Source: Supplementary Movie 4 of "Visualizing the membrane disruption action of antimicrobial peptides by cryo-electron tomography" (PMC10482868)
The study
The authors use cryo-electron tomography of E. coli minicells and high-speed atomic force microscopy (HS-AFM) of lipid bilayers to examine how two antimicrobial peptides act on bacterial membranes: pepD2M, a designed 14-residue peptide, and melittin, from bee venom.

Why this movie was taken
To follow a membrane over seconds during peptide treatment, which frozen samples cannot show. There are no cells here: the sample is a bilayer of E. coli polar lipid extract on mica, imaged in water at room temperature by tapping-mode HS-AFM. PepD2M was injected to a final 16 µg/mL; its exact injection time on the printed clock is not stated. Single panel, no fluorescent markers. The orange-brown shading presumably represents surface height, with darker meaning lower as is usual in AFM, but no colour scale is given. One frame per second, clock 0 to 222 s. Field 500 × 500 nm (256 × 256 pixels recorded); scale bar 100 nm. The authors' processing included tilt subtraction and drift correction.

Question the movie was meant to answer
Does the surface of the lipid bilayer change over time with pepD2M, and if so when, where and how?

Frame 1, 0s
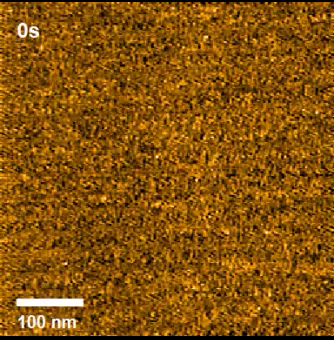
The system is a single lipid bilayer of E. coli polar lipids resting on mica. This extract is mostly zwitterionic phosphatidylethanolamine, with anionic phosphatidylglycerol and cardiolipin supplying negative charge. In water these lipids pack into a fluid sheet about 4–5 nm thick, whose molecules exchange places far faster than one frame per second can follow. In the bacterium, such a sheet is the barrier that holds ion gradients. Here it stands alone, without proteins, lipopolysaccharide or cell wall, and the mica limits how far its lower leaflet can bend or be crossed.

The experiment asks what pepD2M does to that sheet. Like many short antimicrobial peptides, it is probably cationic and amphipathic, so it should bind the anionic headgroups and wedge into the upper leaflet. From there it could thin the membrane, open pores or strip lipid away, each of which should leave a different height pattern.

At 0 s the bilayer appears continuous and flat: no hole, step, edge or raised patch stands out, even in the close-up. The fine speckle is about pixel-sized (roughly 2 nm) and probably scan noise, so it should not be read as pores. Because the injection time is unknown, this intact-looking surface cannot be called strictly peptide-free.

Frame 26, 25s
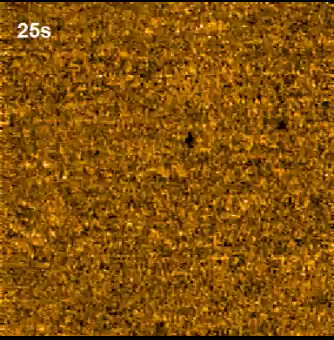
The bilayer has begun to thin at isolated points while the rest of the sheet stays level. A first pit, about 15 nm across, appears at 15 s and is still at the same site at 25 s, without clear growth. A second opens about 140 nm away at 23 s and is there in each scan to 25 s. Their persistence sets them apart from the speckle. A third low spot elsewhere lasts only from 22 to 23 s, so some openings are fleeting.

The movie carries no height scale, but the authors' supplementary material puts the deepest such pits at about 1 nm in a bilayer about 4 nm thick. These are therefore dimples in the upper part of the sheet and not holes through it. Amphipathic peptides lying among the headgroups of one leaflet push lipids apart, so the chains spread and the membrane thins (PMC4999517). Daptomycin, another membrane-active peptide, makes dimples about 0.9 nm deep in other bilayers (PMC7725780).

A local cluster of pepD2M could thin the sheet in this way, and scattered, staggered starts fit chance clustering better than uniform thinning. That is a candidate only: the injection may not have happened yet, and packing defects, mica contact or tapping could also start a dimple.

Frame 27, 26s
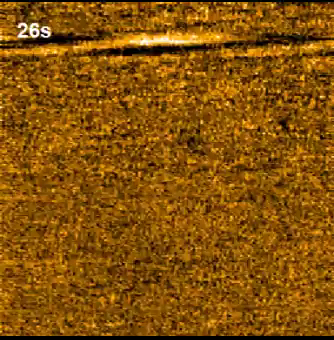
The bilayer shows no convincing new lesion over this second. The streak of paired high and low bands spans the full field width but only about a tenth of the scan lines, so it lasted about a tenth of a second. Membrane on both sides of it is level, so it most likely records a jolt to the tip or the liquid rather than a lipid ridge or trench.

Both pits are still traceable but weaker: the newer one is now a shallow, diffuse depression, and the older one a faint mark. Lipid may be flowing back to level them, or the tip may be tracking less faithfully after the jolt; one frame cannot separate these.

Adding peptide solution could cause such a jolt. If this was the injection, the pits came before pepD2M, and pre-existing packing defects or tip damage would explain them better.

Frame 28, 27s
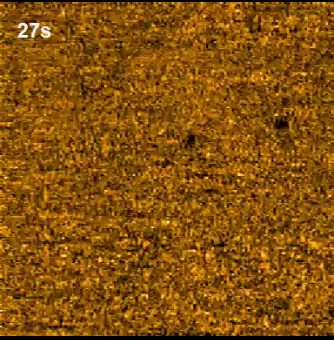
The bilayer still holds both pits and is otherwise level, so the disturbance at 26 s left no ridge, trench or tear behind. That supports a brief mechanical jolt over a membrane event. The two pits are distinct again at the same sites, about 140 nm apart. The older is roughly 20 by 15 nm and the newer about 12 by 15 nm, with no growth beyond frame-to-frame variation.

My suggestion that lipid was resealing them now looks unlikely: poorer tip tracking explains the fading more simply than two holes refilling and reopening at the same places within a second.

Staying put in a fluid sheet suggests that something pins the pits, such as mica contact or molecules lining their rims. Whether those molecules include pepD2M remains open. If 26 s was the injection, a quiet first second is unsurprising, because peptide must still mix, diffuse to the surface and accumulate there.

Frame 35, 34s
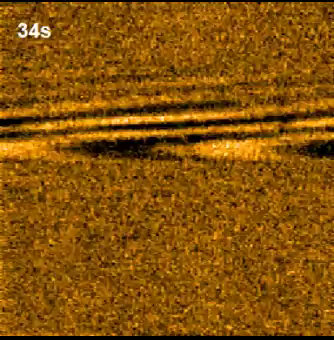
The bilayer kept both pits at their sites from 27 to 33 s, 15–25 nm across, with outlines that varied between scans. The newer pit gained a little: its area averages about 340 nm², against about 250 nm² just after it opened, while the older one fluctuates without a clear trend. More membrane seems to be joining the newer dimple, though a few scans of so small a pit are thin evidence. A third faint low spot recurs at the field's edge, too close to the border to call a pit.

At 34 s the slanted high and low bands run across the whole width, occupy roughly a fifth of the scan lines (about 0.2 s), and weaken away from one abrupt boundary. That is probably damped ringing of the tip or liquid, not membrane rippling. The bands cover both pit sites, so the pits cannot be judged here; the membrane outside them is level.

This jolt is at least as good an injection candidate as the one at 26 s, but a second jolt within 8 s also means such jolts need not mark an injection. If pepD2M entered now, these pits were there before it.

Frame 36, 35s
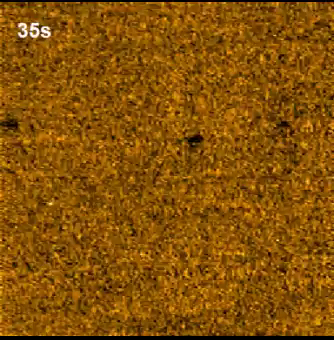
The bilayer comes through the 34 s disturbance level and unbroken between its pits, so the bands were ringing of the tip or liquid, as suspected, and not rippling lipid. Both known pits are back at their sites, about 135–140 nm apart. The central one is well defined and now larger than before the disturbance, close to twice the area it had at 25 s; the older one is smaller and fainter. The two dimples are therefore beginning to differ, one gathering more thinned membrane and one holding or losing it.

The low spot at the field's edge, which I had declined to call a pit, now looks like one: it is as dark as the best-defined pit and about 25 nm long, though cut by the border. It may have deepened, or slight drift may have brought more of it into view. Since it was already faintly present, it is weak evidence for new attack by pepD2M.

All three are elongated along the scan lines, so some of their length may reflect tip tracking. If 34 s was the injection, little peptide has probably bound yet.

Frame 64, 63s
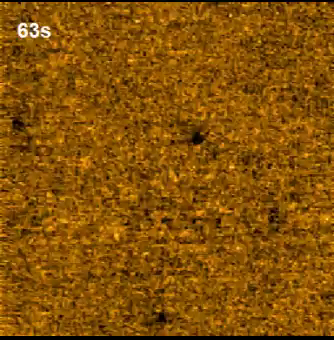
The bilayer is now both losing and gaining pits, while most of the sheet stays level. The older of the two original pits fades from about 42 s and is not recognisable from about 47 s on, so lipid has probably relaxed back to full thickness there. My earlier picture of all the pits as pinned, long-lived defects was therefore too general. Another jolt crosses the scan at 41 s, over membrane away from the pits, so these disturbances recur and do not single out one injection time.

The central pit persists, swelling at about 45–50 s and then shrinking back, with no sustained widening. The edge pit now lies wholly inside the field at about 17–20 nm, confirming it as a real pit. Three new low spots appear: one at the opposite edge for only 46–47 s, one far from the others from 56 s (about 15 nm across by 63 s), and one from about 60 s, some 165 nm from the central pit. That last one looks patchy at 63 s but is clear in the scans before it, so it is a real opening.

This looks like local thinning that mostly heals unless something holds it. Bound pepD2M gathering and dispersing could do that, and a delay after injection would fit slow accumulation, but a few openings and closures do not show accelerating damage.

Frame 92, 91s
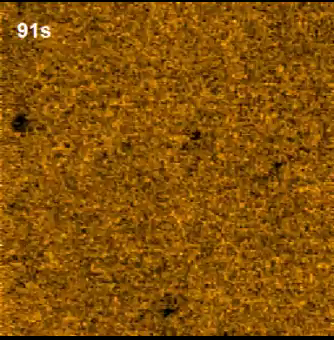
The bilayer is still level overall, but its pits now behave differently from one another. The pit near the field's edge is the clearest gainer: from about 17 nm in the early 60s it widens to roughly 23 nm by about 70 s and 25 nm by 82–91 s, almost doubling its area. It also reads deeper at first, then the gain slows. This is the clearest sustained enlargement so far. The central pit shrinks over the same time, to about 14 nm, and becomes patchier, so the sheet is not thinning everywhere at once.

The pit that opened at about 60 s persists until about 68 s and is gone by 70 s. A further pit opens between 70 and 73 s, about 15–20 nm across, and later weakens to a ragged mark. It lies about 130 nm from the central pit but in a different direction from the original one that faded, some 70 nm away from it, and about 70 nm from the one just lost. It is thus a fresh site. The lowest pit, distinct at 63 s, fades at 66–69 s, then returns and persists from about 70 s.

One dimple growing while others heal fits local gathering of pepD2M at some sites more than a sheet-wide effect, but repeated tapping or mica contact could also contribute.

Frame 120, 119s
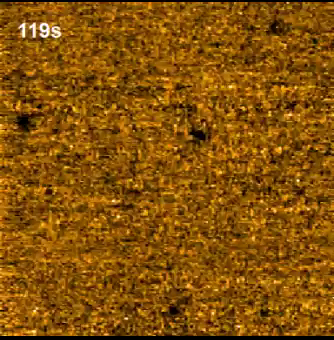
The bilayer keeps turning over pits, opening one and losing another while the sheet between them stays level. A new pit appears near the field's edge at about 94–95 s and stays at the same site through 119 s, varying from about 10 to 20 nm. The ragged pit right of centre broadens diffusely to about 25 nm at 95–96 s, then disappears by 100 s, so lipid there has probably returned to full thickness. A shallow dimple needs only a small flow of lipid, or dispersal of the peptide holding it thin, to level out this fast.

The central pit makes the clearest gain, from about 14 nm at 91 s to about 20 nm across by 110 s. PepD2M gathering there could hold the membrane thin, though repeated tapping is not excluded. The pit lowest in the field fades and returns at its old site, which noisier tracking may partly explain.

The edge pit has not continued to widen, and a pit of similar breadth closed within about 4 s, so width alone does not protect a dimple; depth or the amount of bound peptide may matter more.

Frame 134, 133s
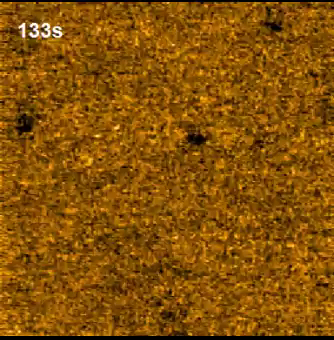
The bilayer still opens small, short-lived pits, while its central pit enlarges. The central pit goes from about 22 nm before 120 s to about 25 nm across by 127–133 s, with its area up by roughly half, which continues the growth that began after 91 s. The left edge pit fluctuates at about 20–30 nm without a trend, and the upper one stays at 10–20 nm. The enlargement has therefore moved from the edge pit to the central one, so the sites do not seem to answer to one common change in the sheet.

A new pit about 10–12 nm across forms roughly 90 nm from the central pit: there is only a faint hint at 123–124 s, it is distinct from 125 to 131 s, and it is fading by 133 s. That is closer to the central pit than the ragged one that closed by 100 s, so it is a fresh site. The pit lowest in the field weakens at 124–128 s, then returns as a diffuse low patch.

Fleeting small pits beside lasting larger ones suggest that most thinned spots relax unless enough stabilising material, possibly pepD2M, gathers there. Depth cannot be compared reliably at this size, because a blunt tip blurs small dimples most. Damage remains local, with no sign of wholesale lipid removal.

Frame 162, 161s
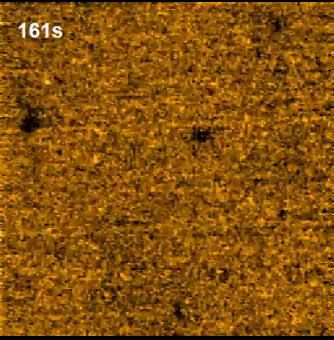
The bilayer keeps its two main pits open without letting either spread. The left edge pit stays about 20–30 nm across, and at 161 s it throws out a ragged margin that makes this its broadest single outline so far, only slightly beyond earlier swings. The central pit gives back part of its recent gain: from about 25 nm it becomes faint and diffuse at 145 s, recovers, turns shallow and mottled at 156 s, then is dark but patchy again at 161 s. The edge pit, crossed by nearly the same scan lines, stays sharp at both times, so a brief partial levelling of the central dimple is more likely than poor tip tracking. Lipid, or peptide with lipid, may be moving in and out of it within a second or two. The disturbance at 156 s is confined to the first scan lines, well away from both.

The upper and lowest pits weaken and return at their old sites, suggesting a lasting weakness even when the dimple is nearly level. A new spot about 10 nm wide at 161 s needs confirmation. Healing and stabilisation, possibly by pepD2M, seem roughly balanced, with no accelerating breakdown.

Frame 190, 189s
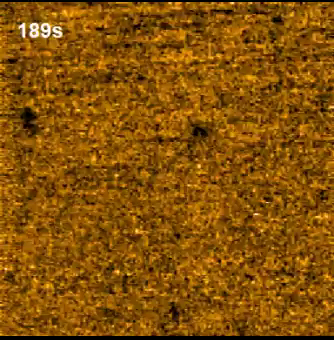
The bilayer has settled into a near-steady state: the same four weak sites persist, no new lasting pit joins them, and the sheet between them stays level. It still opens spots that do not last: one about 60 nm from the central pit shows at 178–181 s and is gone by 183 s.

The left edge pit remains open and is on average slightly larger than before 160 s, about 28–29 nm against 26–27 nm, with a ragged tail at 189 s. That is a slow creep at most. The central pit, smaller on average than at its peak near 130 s, changes outline more: compact at 166–170 s, narrow and stretched across the scan lines at 175 s, oblique and patchy at 180 s, then broad and patchy at 189 s. Because its long axis changes direction, smearing along scan lines cannot explain its shape alone; lipid and any bound peptide may be rearranging at a soft margin, though noise contributes.

The lowest pit is very weak at 166 s, returns at about 170 s and persists, while the upper one is clearest at 180–185 s. The 10 nm spot seen at 161 s did not last. Such site memory suggests retained peptide or a mica-linked defect. If pepD2M is acting, its visible effect here remains local.

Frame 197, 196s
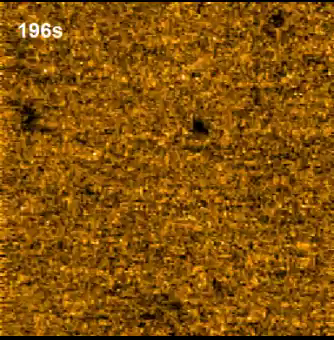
The bilayer stays in its near-steady state: the same four weak sites persist, and the membrane between them gains no lasting pit. The central pit is reorganising rather than growing. It looks like two adjoining lobes at 190 and 192 s, then a single compact low area about 20–25 nm across at 196 s. A thin bridge of lipid, perhaps with bound peptide, may be forming and giving way inside it, although noise in so few pixels could also divide the floor.

The left edge pit alternates between compact and ragged at about 20–30 nm. The upper pit is present throughout and, at about 20 nm, is at its clearest at 196 s, but one scan does not establish growth. The lowest pit blurs at 192 s, recovers by 194 s and is a diffuse patch at 196 s, so partial refilling or poor tracking remains possible there. If pepD2M stabilises these rims, it is maintaining local defects without spreading them.

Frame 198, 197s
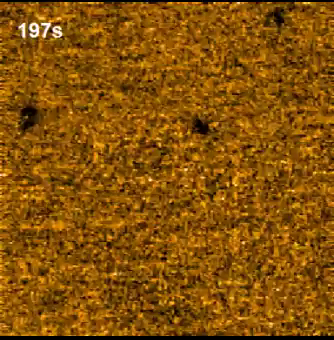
The bilayer shows no lasting change over this second: its pits fluctuate at their rims, and the sheet between them stays level. The left edge pit goes from ragged to compact, with a darker floor about 25 by 35 nm and a shallower notch on one side. Lipid, perhaps with bound peptide, may be shifting in and out of this rim. Since the pit has alternated like this before, one longer outline does not establish growth. The central pit holds at about 20–25 nm, and the upper pit stays open but becomes more ragged, so its clearer form at 196 s was probably fluctuation too.

The lowest pit fades to mottling, as it has before, through partial refilling or noise. A faint low spot lies about 95 nm from the central pit, but is too weak to call an opening. If pepD2M is holding the larger rims open, it still is not making them spread.

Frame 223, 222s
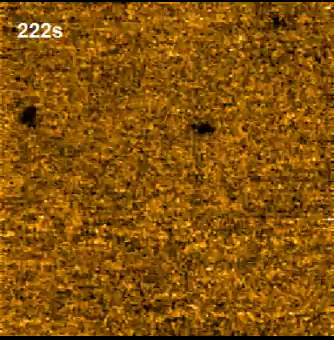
The bilayer ends the movie with two main pits open, a weaker third, and the lowest site levelling out. The left edge pit varies between ragged and compact and finishes at about 25 by 33 nm, within its earlier range. The central pit narrows to an oblique mark about 20 nm long at 218 s, then reads about 33 by 17 nm at 222 s. Its long axis now follows the scan lines, so one scan does not establish growth.

The upper pit is clear until about 209 s, then weakens unevenly to a spot about 15 nm wide that is still there at 222 s. The lowest is only a diffuse low patch by 205 s and cannot be picked out by the end, so lipid has probably returned to near full thickness there. My picture of four persistent sites is reduced to three.

Over 222 s, damage stayed local and partly reversible, with limited growth at the two main pits and no bulk lipid loss. PepD2M may stabilise the survivors, but the uncertain injection time and early pits leave mica pinning or tip damage possible. At about 1 nm, the maximum depth the authors report, the pits would not span the bilayer; whether such thin spots leak ions in a cell is not shown here.

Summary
A bilayer of E. coli polar lipids is a fluid sheet that should level out small thinned spots unless something holds them. At 0 s the sheet was flat. Pits about 15 nm across appeared at 15 and 23 s, before two brief mechanical disturbances (26 and 34 s). Further jolts came at 41, 156 and 171 s, so none of them identifies the pepD2M injection. The membrane came through all of them without a tear.

From about 40 s the sheet gained and lost pits. One original pit faded by about 47 s; one lasted from about 60 to 68 s; another opened at 70–73 s and vanished by 100 s. Longer-lived pits began at 56 s (the lowest) and 94–95 s (the upper). The edge pit grew most, from about 17 nm across near 60 s to 25 nm by 82–91 s, then crept to about 28 nm by 190 s. The central pit rose and fell: about 14 nm at 91 s, 25 nm by 130 s, then slightly smaller. By 222 s these two remained, with a weaker upper pit, together covering under 1% of the field. PepD2M may hold such spots thin, but mica contact or tapping could also do so.

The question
Yes, the surface changes. When: no lasting pit appears before 15 s; pits then turn over from about 40 s. Where: at a few scattered sites, with level membrane between them. How: as local low spots 10–35 nm across that open, change outline and often fade at the same site. The edge pit shows lasting growth, but none joins another or visibly strips the sheet away. Frames at 25, 63, 91, 133 and 222 s show this best; the bands at 34 s are not membrane structure.

The authors' supplementary material gives a maximum depth of about 1 nm against a bilayer of about 4 nm, so these are dimples and not holes through the membrane. That fits peptide thinning the upper leaflet, as surface-lying peptides do in other bilayers (PMC4999517). In a companion pepD2M recording of another field, starting at 460 s, low areas reach several thousand nm² and then shrink again, so this movie probably shows only an early or mild stage.

Attribution to pepD2M is unresolved within this movie, because the injection time is unknown, the earliest pits may precede it, and no peptide-free control is shown.

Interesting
1. Lasting pits barely wander. The upper and central pits keep their spacing within a few nanometres from about 95 s to the end, while the edge pit nears the central one by about 20 nm up to 145 s and then holds. Daptomycin dimples in other bilayers diffuse at about 0.7 µm/s (PMC7725780), so these are probably held by mica or by large peptide clusters. Confidence: fairly high that they are held, low for the cause. Test: repeat on a polymer-cushioned or pore-spanning bilayer.

2. Some pits fade and return at the same site, notably the lowest one, but new pits usually open at fresh sites. Retained peptide or a substrate defect could leave a weak spot. Confidence: moderate, since noise can hide small pits. Test: image slowly before and after washing out peptide, with labelled pepD2M.

3. The two main pits grow at different times: the edge pit mostly between 60 and 80 s, the central one between 91 and 130 s. Local gathering of peptide would do this; a change in the whole sheet would not. Confidence: moderate for the timing, low for the cause. Test: measure lifetime, depth and area across peptide doses, including none, and across tapping forces.

